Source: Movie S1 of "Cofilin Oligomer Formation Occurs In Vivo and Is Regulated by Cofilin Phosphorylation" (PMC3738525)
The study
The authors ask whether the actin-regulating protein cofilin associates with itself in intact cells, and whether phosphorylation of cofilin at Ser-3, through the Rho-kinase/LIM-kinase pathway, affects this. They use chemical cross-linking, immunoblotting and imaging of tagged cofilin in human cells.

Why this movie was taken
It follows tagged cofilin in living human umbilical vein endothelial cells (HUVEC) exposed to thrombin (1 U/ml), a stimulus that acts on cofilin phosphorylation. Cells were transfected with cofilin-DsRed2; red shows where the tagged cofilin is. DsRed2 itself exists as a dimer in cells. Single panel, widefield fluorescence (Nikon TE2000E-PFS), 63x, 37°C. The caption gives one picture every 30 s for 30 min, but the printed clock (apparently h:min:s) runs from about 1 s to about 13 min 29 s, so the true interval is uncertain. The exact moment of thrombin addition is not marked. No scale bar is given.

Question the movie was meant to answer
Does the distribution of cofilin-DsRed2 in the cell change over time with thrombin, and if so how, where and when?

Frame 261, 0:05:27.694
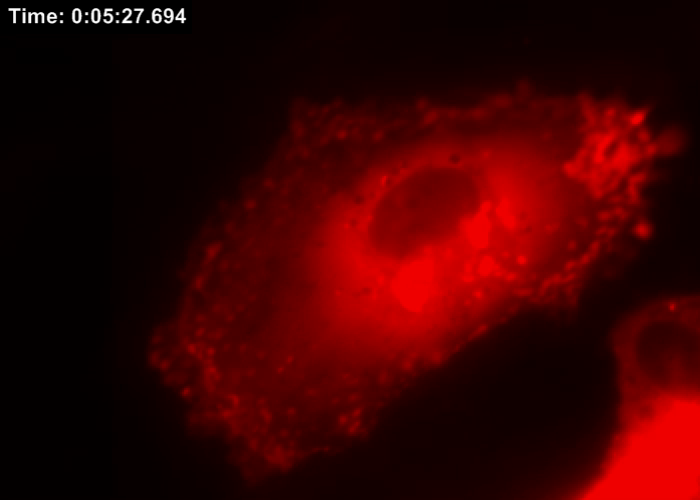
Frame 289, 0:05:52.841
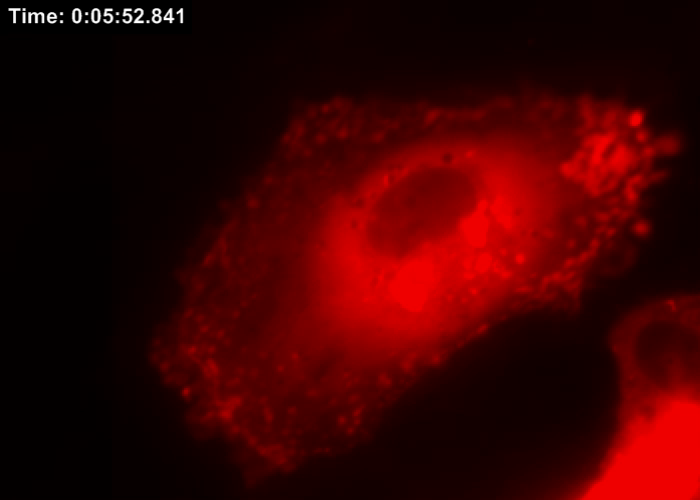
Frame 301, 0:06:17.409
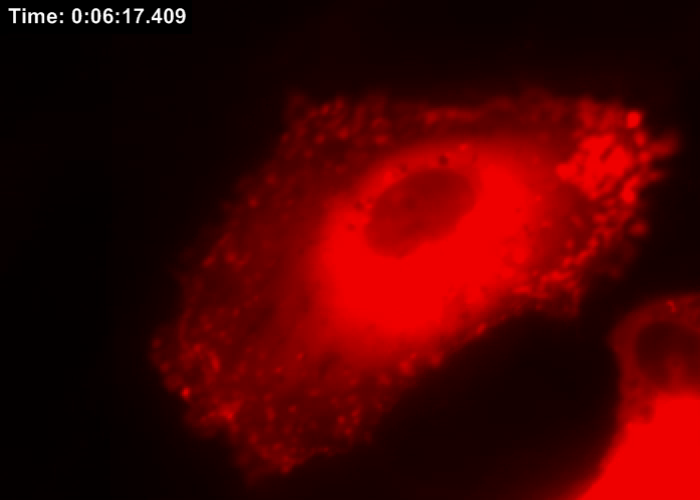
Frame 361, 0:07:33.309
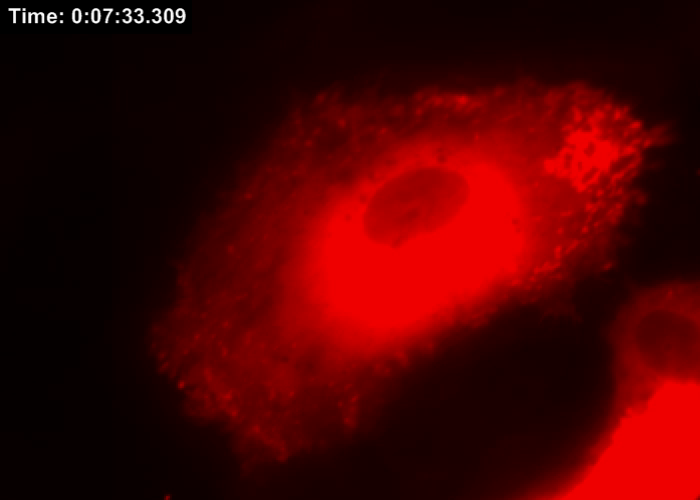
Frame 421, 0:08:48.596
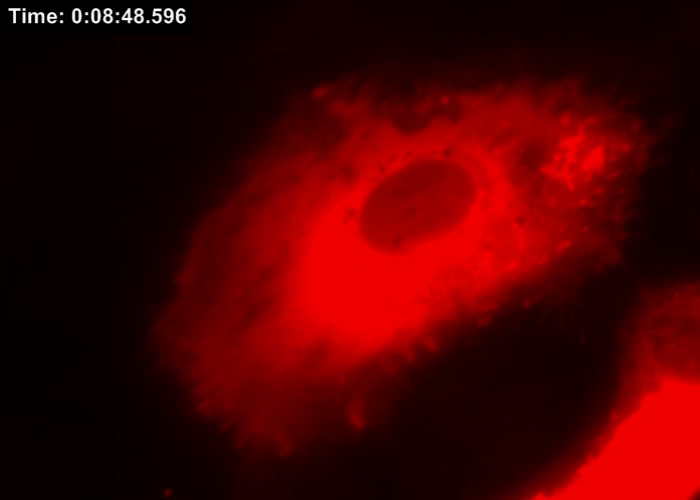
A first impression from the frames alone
A sharp regime change within about 25-75 s of a disturbance seen in both cells. In the frames, the edge of the principal cell keeps remodelling locally until 7:08. Both cells then jump slightly at 7:08-7:33. By 7:58 most marginal cofilin-DsRed2 puncta have faded, and by 8:48 the two cells have withdrawn from each other and the corner meshwork has shrunk. Thrombin is known to activate Rho signalling and contraction in endothelium within minutes. Inference: the jump could be thrombin addition, making the earlier minutes an unlabelled baseline and giving a very short latency for loss of cofilin puncta. A focal shift at 7:33 is the main competitor, but the changes continue stepwise afterwards.

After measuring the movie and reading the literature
Cofilin spots dissolve soon after mid-movie disturbance
In one cell, bright cofilin spots along the edge melt away within about a minute of a movement of the dish and a rise in stray light seven minutes into the movie. Someone may have been adding thrombin then, but no record says so, and the paper already reports the melting.

What decides the question cannot be tested here: there is no acquisition log, vehicle control, second movie or volume marker, and only one of the two cells can be scored. Everything below is one cell in one movie.

The first reader saw both cells jump at about seven minutes and the edge spots then fade. Of all 32 intervals between pictures, only 7:08 and 7:33 show a large shift shared by regions of both cells, with a small residual after. Background light rises by a fixed two counts or so with the first shift and is gone by 10:35; it behaves as added light, not gain. I infer someone at the stage. Against that, the light rises again in the last picture without movement, and the printed clock shows no pause.

The biology follows at once. Along three of three stretches of margin, punctum contrast falls by about 40-55% from 7:08 to 7:58, with the best break at 7:33-7:58. Puncta normally come and go, so I measured that too: after two pictures, 65-95% of punctum sites are still occupied beforehand, but 29% for sites present at 7:08. Aligned streaks appear at 7:58. The dense corner erodes over about four minutes.

Simple blur does not reproduce this: blurring the 7:08 picture to the same contrast predicts far less fine detail than is seen. A change of focal plane could still exaggerate the speed.

Several measurements go against the claim. The two cells do not withdraw from each other by 8:48; the neighbour's edge advances. The neighbour is too saturated to score. The early minutes are not a flat baseline, since lower-left contrast was already down about a third. And fluorescence is kept in the lower-left margin as a whole but not in every part, so local dispersal is likely rather than shown.

Was it thrombin? Somewhat more likely than not. In HUVEC the same dose raises active RhoA within a minute and redistributes edge actin, so a seven-minute lag would be odd. But the legend says cells were stimulated and then observed, and dissolution within ten minutes fits that as well.

The paper already reports the dissolution, citing this movie and Figure 6A. What is left is a timing: the movie may contain its own pre-stimulus period, with loss within about a minute in one cell. Phosphorylation at Ser-3, and whether untagged cofilin does this, are untested here.

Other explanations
1) Focal shift with no biology (about 8%).
For: the stage moves at 7:33; widefield; no volume marker.
Against: blurring the 7:08 picture until its coarse contrast matches 7:58 predicts a fine/coarse ratio of about 0.11-0.13. The measured ratio is 0.25-0.32, at or above the 7:08 value of 0.21-0.25, in 3 of 3 margin boxes. Noise or compression can lift this ratio when contrast is low, and a Gaussian blur is not a true z-move, so this excludes simple blur but not a change of plane. Edge fibres and a debris spot stay crisp, and corner erosion continues for minutes. A partial plane change may exaggerate the speed.

2) Thrombin present from time 0, with a delayed response or a bumped dish (about 25%).
For: caption order; "within 10 minutes" fits a start at 0; slow decline before 7:08.
Against: coincidence of the break with shift and light; RhoA rises within 1 min in HUVEC.

3) Mechanical, flow, temperature or vehicle effect of an addition (about 10%).
For: no vehicle control for Movie S1 or Fig 6A.
Against: nothing in this movie; Fig 6A only shows that thrombin-treated fields lack puncta.

4) Display gain, bleaching or saturation (below 5%).
Against: a gain step at 6:17 left the puncta count at 45 before and 48 after; an offset of about 2 counts cannot halve contrast on means of about 65-130; the break is abrupt.

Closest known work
PMC3738525 (source; opened by passages): nearest. Same dissolution after thrombin, from this very movie, stated as complete within 10 min. Left as new: the break time in the file, the coincident shift and light, and the fast margin against slow corner in 1 cell.

PMC4320108 (opened by passages): live GFP-actin in HUVEC with 1 U/ml thrombin. Same: edge structure redistributes through the cytoplasm, protrusion falls, RhoA rises within 1 min. Different: actin, not cofilin; edge actin first rises briefly; stress fibres increase significantly only at 30-50 min, later than the streaks here.

PMC4750094 (opened by passages): thrombin in porcine aortic endothelium, resistance minimum at 3-5 min, di-phosphorylated myosin peaking near 3 min. No cofilin in the passages read.

PMC3877059 (opened by passages): cofilin-mRFP expression and imaging light cause spontaneous rods in neurons. A caution about tagged aggregates; induced rods there fade with a half-life of about 47 min after washout.

No paper timing cofilin-punctum loss after thrombin in endothelium was found in 9 searches.

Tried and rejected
- Phase correlation mis-stated the shifts; replaced by box-wise cross-correlation, first on sampled intervals, then on all 32.
- Thresholded cell area jumped when the two cells merged at the threshold; not used.
- Unregistered gap widths were inconclusive; registered edges do not support withdrawal.
- "Fades where it stands" was too strong alone, since puncta turn over before 7:08 too; replaced by a comparison with baseline turnover.
- "Local mean is kept" was narrowed: true of the whole lower-left box, not of every sub-box or of the corner.
- Gain change as the cause was rejected using 6:17; simple blur was rejected by simulation.
- A clock pause at 7:08 was looked for and not found.

